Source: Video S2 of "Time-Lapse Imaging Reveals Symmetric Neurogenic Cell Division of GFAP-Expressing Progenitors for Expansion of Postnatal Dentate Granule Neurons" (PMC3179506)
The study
The authors film GFAP-expressing, astrocyte-like progenitor cells in cultured hippocampal slices (350 µm thick) from early postnatal mice (postnatal days 4–6). They follow individual divisions in the dentate gyrus (hilus and subgranular zone), then fix and immunostain the slices to find out what the daughter cells have become.

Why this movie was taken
It is one example of a followed daughter cell pair. The mice carry eGFP under the mouse GFAP promoter, so the grey signal is eGFP in cells with GFAP promoter activity; many neighbouring cells are labelled too. Single panel, confocal, 40× objective. White arrowheads mark the eGFP+ daughter cells. The printed clock runs from 0 hr to 12 hr over 7 frames, so probably 2 h apart (the paper says stacks were taken every 2 or 4 h). Time zero is defined as the time at which one eGFP+ cell divided into two. No scale bar is seen in the frames; whether each frame is a single plane or a projection is not stated. The cause of the black band at the top of the last frame is not stated.

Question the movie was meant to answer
What do the two daughter cells do after division, in position, shape and eGFP signal, before their identity is tested by staining?

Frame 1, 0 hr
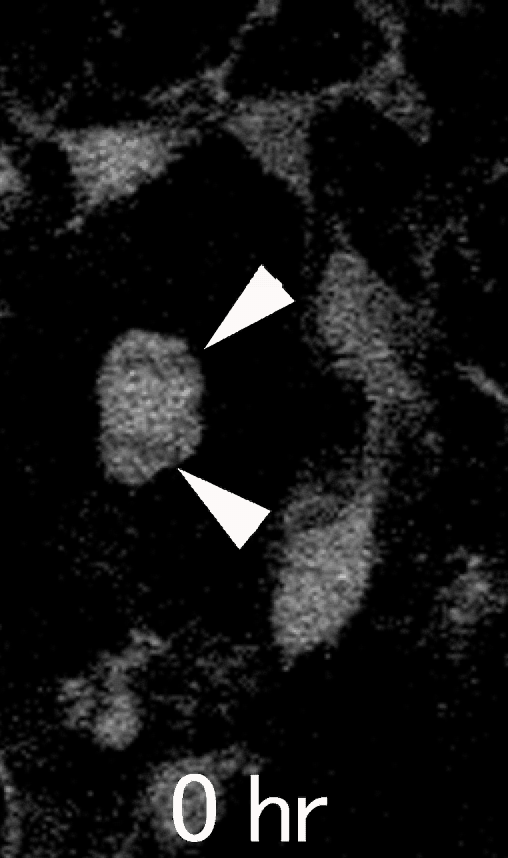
In the early postnatal dentate gyrus, GFAP-expressing, astrocyte-like progenitors in the hilus and subgranular zone still divide. Other work on mice with a GFAP-promoter GFP reporter shows that such cells contribute to granule neurons, radial glia-like cells and astrocytes (PMC10547214). Here eGFP reports GFAP promoter activity, but ordinary GFP has a half-life of about 26 hours (PMC6359690), so both daughters should inherit their mother's protein and could stay bright for hours even if one shuts the promoter off. Following one pair tests whether the sisters separate, grow processes and keep similar signal before staining reveals their identities.

The marked pair is at, or only just past, division. The two arrowheads point to opposite ends of one compact, smooth-edged oval, and no dark cleft runs between the sisters, so they are probably still pressed together or overlapping in depth; cytokinesis itself is not resolved. The eGFP is not uniform: roughly the last third of the oval, at one marked end, is about a quarter to a third dimmer than the middle, with a sharp step between them. That step could be where one sister begins, lying deeper or thinner, but unequal sharing of eGFP cannot be read from it. The pair shows no processes, which fits mitotic rounding, though thin ones could be too dim or out of focus. Labelled neighbours, by contrast, have angular or elongated bodies, some tapering into branches that join a loose meshwork, as astrocyte-like cells do.

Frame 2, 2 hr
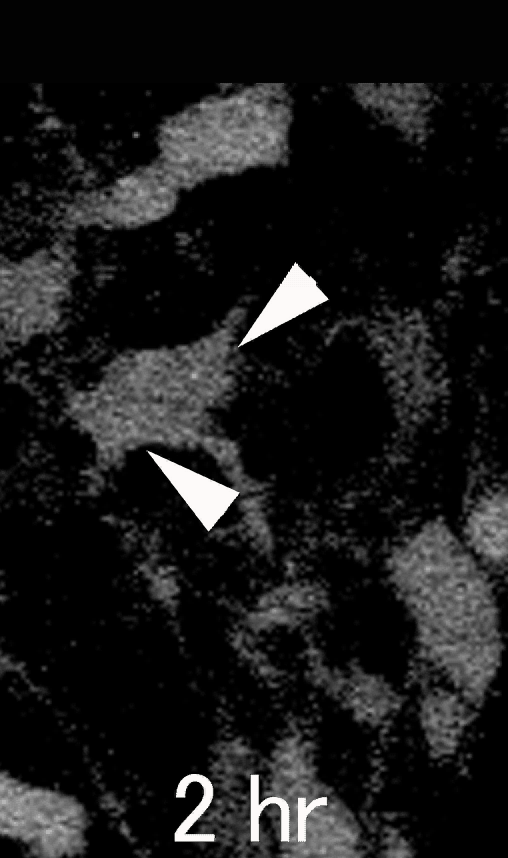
The daughters are leaving the rounded mitotic state and respreading within two hours of division. The smooth oval has become a broad, angular body: a short, tapering process rises from one corner, a longer curved one runs from the opposite side, and blunt points mark the far end. Probably the stiff mitotic cortex has relaxed, and actin-driven protrusion with microtubule regrowth is pushing cytoplasm outward. Alternatively, thin processes kept through mitosis have refilled with eGFP: cortical radial glia retain their basal fibre through division whereas neuroepithelial cells retract and regrow theirs (PMC5290330), and another pair in this study (Video S1) already has fine processes at 0 hr. A neighbour's branch overlapping the pair is also possible.

The sisters remain in contact or overlapping, with no boundary between them, so I cannot assign each process to one daughter. The eGFP is even across the body, and the dimmer end seen at 0 hr is gone, which suggests that it reflected depth or overlap rather than a lasting difference between sisters. Averaged over the whole pair the signal is almost unchanged, as expected when inherited protein simply spreads with the cytoplasm. The neighbours' arrangement has changed so much that a shifted imaging plane is likely, so their changes are not evidence of migration.

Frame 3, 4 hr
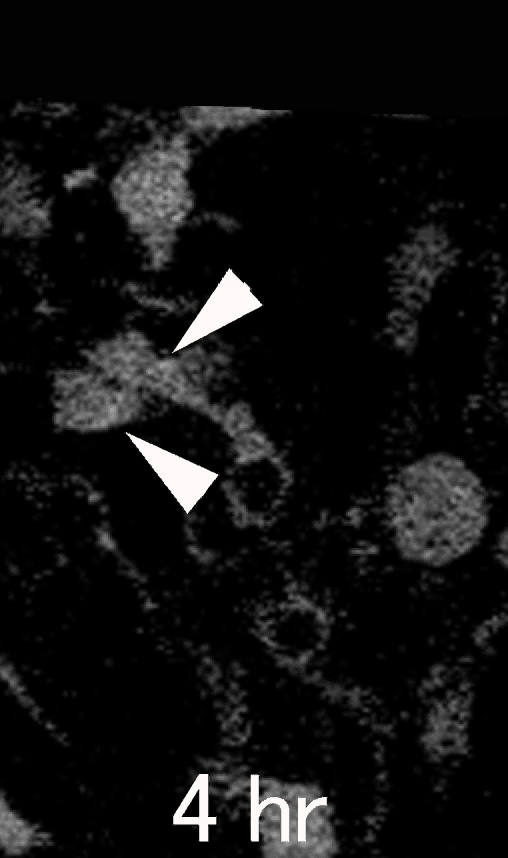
The sisters are becoming individually recognisable while staying in contact. A notch and a narrow seam, where eGFP falls to about half or less of the level on either side, now divide the once continuous body into a compact lobe with a smooth lower edge and a more irregular part that narrows into the long process. This probably reflects each daughter reshaping its own cortex after cytokinesis, though a different optical section through overlapping cells could also reveal the seam. The irregular part, probably one sister, appears to carry the long process, which is beaded. The short process seen at 2 hr is not distinct now, so it may have retracted or left the plane.

The long process meets a thin labelled ring around a dark, unlabelled space. Astrocyte-like cells often wrap neuronal somata or capillaries; this space is less than half as wide as the dividing oval was, so a small vessel fits better than a soma. A second, similar ring lies well away from the pair, so either ring could belong to a neighbour.

The two lobes on either side of the seam are equally bright, so there is still no sign of diverging GFP promoter activity. A separate thin fibre runs below the compact lobe without reaching it. A nearby labelled cell now looks round: either mitotic rounding or another plane.

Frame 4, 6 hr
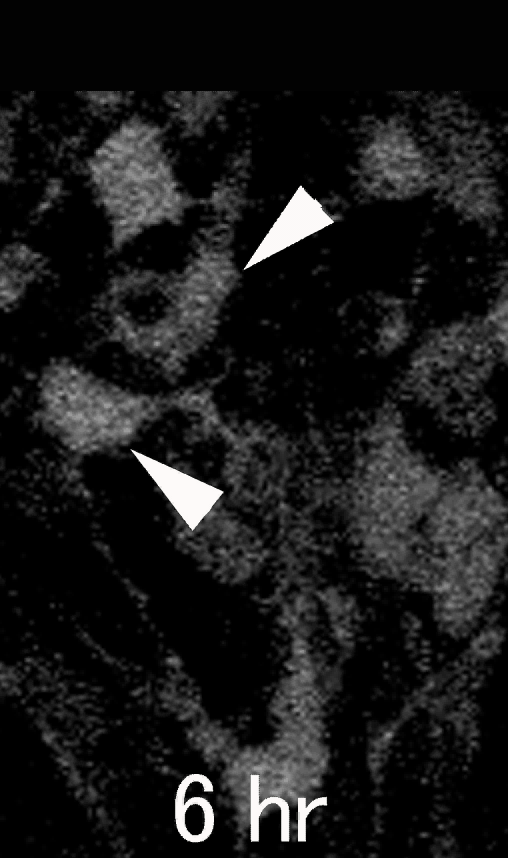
The sisters have parted: a dark gap, about a quarter of a soma length wide, now separates two bodies that were one continuous mass at 4 hr. One has moved off by most of a soma length while the other stays near the original site, probably by crawling or by shifting its soma along a process. A labelled cell just beyond the pair and the thin fibre beside it have shifted much less, which favours real displacement, although other neighbours have changed enough that a new plane could contribute, and the sister's identity rests on the authors' tracking.

Their shapes now differ. The sister that stayed is a compact wedge tapering into a thin, branching process, so my 4 hr assignment of the long process to the irregular sister is doubtful. The displaced sister is elongated, curves around a small dark space, perhaps a capillary, and sends a faint extension away from its sibling. It is about a quarter dimmer, but depth or thinner cytoplasm could explain that, so diverging promoter activity is not shown.

Two adjoining labelled bodies lie where the round neighbour was at 4 hr. Together they cover about twice the area of the round cell, more than simple splitting would be expected to give, so other cells entering the plane are at least as likely as a division.

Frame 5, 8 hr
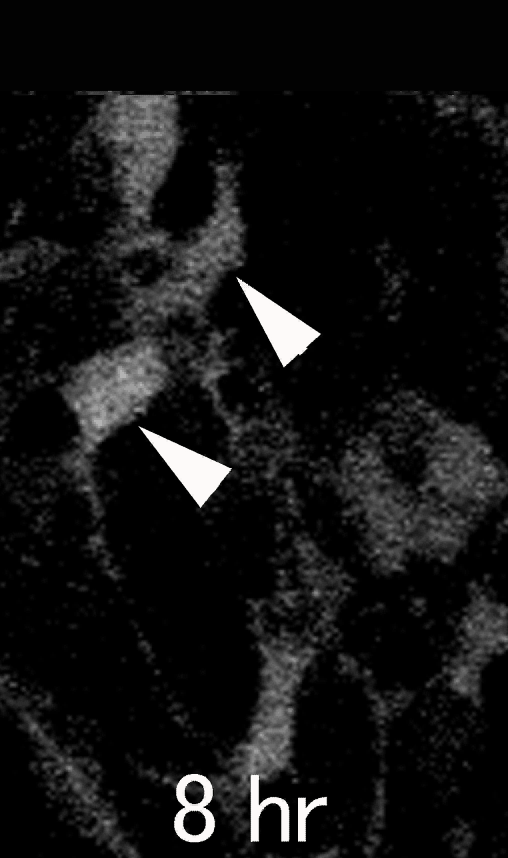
The sister near the original site is reshaping beside a fibre that was already there. Its soma, now compact and blocky, tapers at the corner facing away from its sibling into a thin, beaded process, traceable faintly for almost three soma lengths. The lower part of that path was occupied by a labelled fibre at 4 and 6 hr, so this is not new outgrowth: the soma may have joined or come into focus with an existing process of its own, or it may only overlap a neighbour's fibre. The branch seen on its other side at 6 hr now joins the soma only doubtfully.

The displaced sister is slimmer, still borders the dark space, and its extension away from its sibling is now a distinct stubby process. The gap between them has narrowed to a dim bridge, so the 6 hr separation was not the start of steady migration apart. Both sisters have shifted the same way, and so has an unrelated labelled cell beyond them, which points to some movement of the surrounding tissue.

The compact sister is now clearly brighter, its sibling about two-thirds as bright. The difference has widened because the compact sister brightened while its sibling held its level, so there is no fading to suggest promoter shutdown; a compact shape or better focus could account for the gain.

The neighbour that may have divided now looks like one mass around a dark centre, weakening that reading.

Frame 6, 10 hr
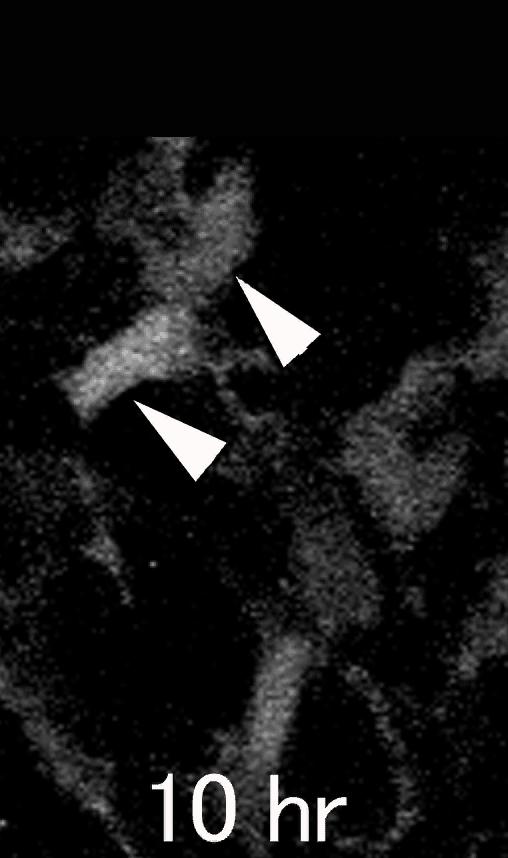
The sisters are touching or overlapping again, so their separation at 6 hr now looks like repositioning within a shared neighbourhood rather than dispersal. The compact sister has lengthened by about a third into a rod whose end meets the base of its sibling, closing most of the dim bridge seen at 8 hr. It is probably redistributing cytoplasm along that axis or shifting its soma, although a tilted section through the pair could also lengthen it.

The long, beaded fibre stays on its old track but no longer reaches the soma; a dark break of about a quarter to a third of a soma length separates them. Retraction should pull the fibre back toward the soma, which is not seen, so either the connecting stretch has left the plane as the soma shifted, or the fibre belongs to a neighbour. The fine branch on the sibling-facing side now joins the soma more convincingly.

The other sister looks broader and more diffuse, and its dark space is no longer clear, which suggests defocus. It remains dimmer, but its signal has not fallen since 6 hr and both sisters keep eGFP, so their fates are still unresolved.

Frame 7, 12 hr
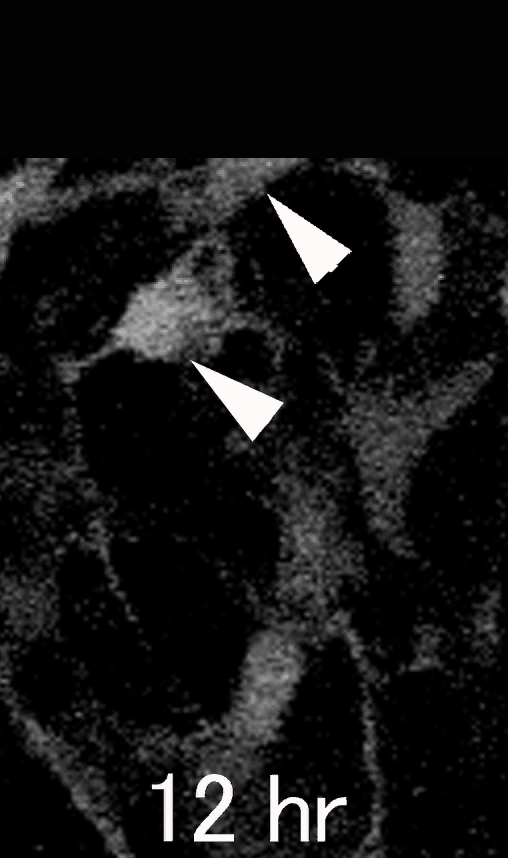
The compact sister has taken on a multipolar, process-bearing shape, replacing the rod seen at 10 hr, and its soma has shifted by about half its own length while the beaded fibre and a rod-shaped labelled cell farther off stay nearly in place. Its soma is now a broad wedge. A thin process leaves the corner facing away from its sibling and bends sharply toward the beaded fibre, while another arcs around a small unlabelled space. The stretch between that bend and the fibre is faint but traceable. This would fit a process anchored in the tissue that follows the moving soma, but a chance overlap with a neighbour's fibre is not excluded.

The soma also tapers toward its sibling, forking around a dark patch and meeting it only through a dim link. The bodies have parted again, but remain neighbours rather than dispersing.

The other sister lies at the cropped edge and merges with a labelled strip, so its shape cannot be judged and its brightness cannot be compared fairly, though it is still eGFP-positive. Branching looks astrocyte-like, yet young neurons also grow processes and inherited eGFP may persist, so only staining can establish either fate.

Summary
In the early postnatal dentate gyrus, GFAP-expressing progenitors divide, then their daughters must regain shape and find a place among neighbours. At 0 hr the pair formed one smooth, process-free oval, consistent with mitotic rounding, with one end dimmer. By 2 hr it had respread to even brightness, with processes at its edges, and by 4 hr a seam separated two lobes. At 6 hr the sisters were distinct: one compact with a fine branch, the other elongated around a dark space. They then stayed close, with a dim bridge at 8 hr, contact or overlap at 10 hr and a narrow gap again at 12 hr. The compact sister changed from wedge to rod to a multipolar soma, probably through cytoskeletal remodelling. Both remained eGFP-positive, but the compact sister was brighter from 6 hr, and the difference grew because it brightened while its sibling held steady to 10 hr. A rod-shaped neighbour brightened by a similar fraction between 8 and 12 hr, so that later gain need not be promoter activity. GFP's half-life is about 26 hours (PMC6359690), so persistence does not show that either cell still transcribes from the promoter. Changes of plane limit what individual processes can tell us.

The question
The movie answers partly. After division the daughters respread (2 hr), become separable (4–6 hr) and remain neighbours, within roughly one or two soma lengths, through 12 hr; two other GFAP-eGFP pairs in this study (Videos S1 and S3) also stay side by side or overlapping for 10 hr. The compact sister is mobile in shape and bears processes by the end (6, 10 and 12 hr), but the long beaded fibre beside it was present from 4 hr and may not be its own. The other is elongated at 6–8 hr, but blurred at 10 hr and unreadable at the cropped edge at 12 hr. Both keep eGFP; the second is dimmer from 6 hr, with depth or thinness as possible causes. Identity is not answered: processes and inherited eGFP suit astrocytes, renewed progenitors or young neurons, and no staining is shown.

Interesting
1. The sisters shift the same way between 6 and 12 hr, about one soma length for the compact sister, while the beaded fibre and a rod-shaped labelled cell beyond it move by about a third of a soma length or less. This could be coordinated migration, but an unrelated cell next to the pair moves with them between 6 and 8 hr, so local tissue deformation is at least as likely. Confidence: moderate for displacement, low for migration. Test: track unlabelled nuclei in full stacks.

2. Labelled cytoplasm repeatedly curves around dark spaces (4, 6 and 12 hr). The clearest, at 4 and 6 hr, are less than half as wide as the dividing oval, which suits capillaries better than neuronal somata; vessels could guide the daughters. Confidence: low, because neighbours could form these rings. Test: stain for an endothelial marker and NeuN, with sparse membrane labelling.

3. A nearby labelled cell is round at 4 hr and replaced by two adjoining bodies at 6 hr. It could be a second division in a local proliferative niche, but the two bodies cover about twice the round cell's area and look like one mass by 8 hr, so a changed plane is as likely. Confidence: very low. Test: add a live chromatin reporter and map divisions in space and time.

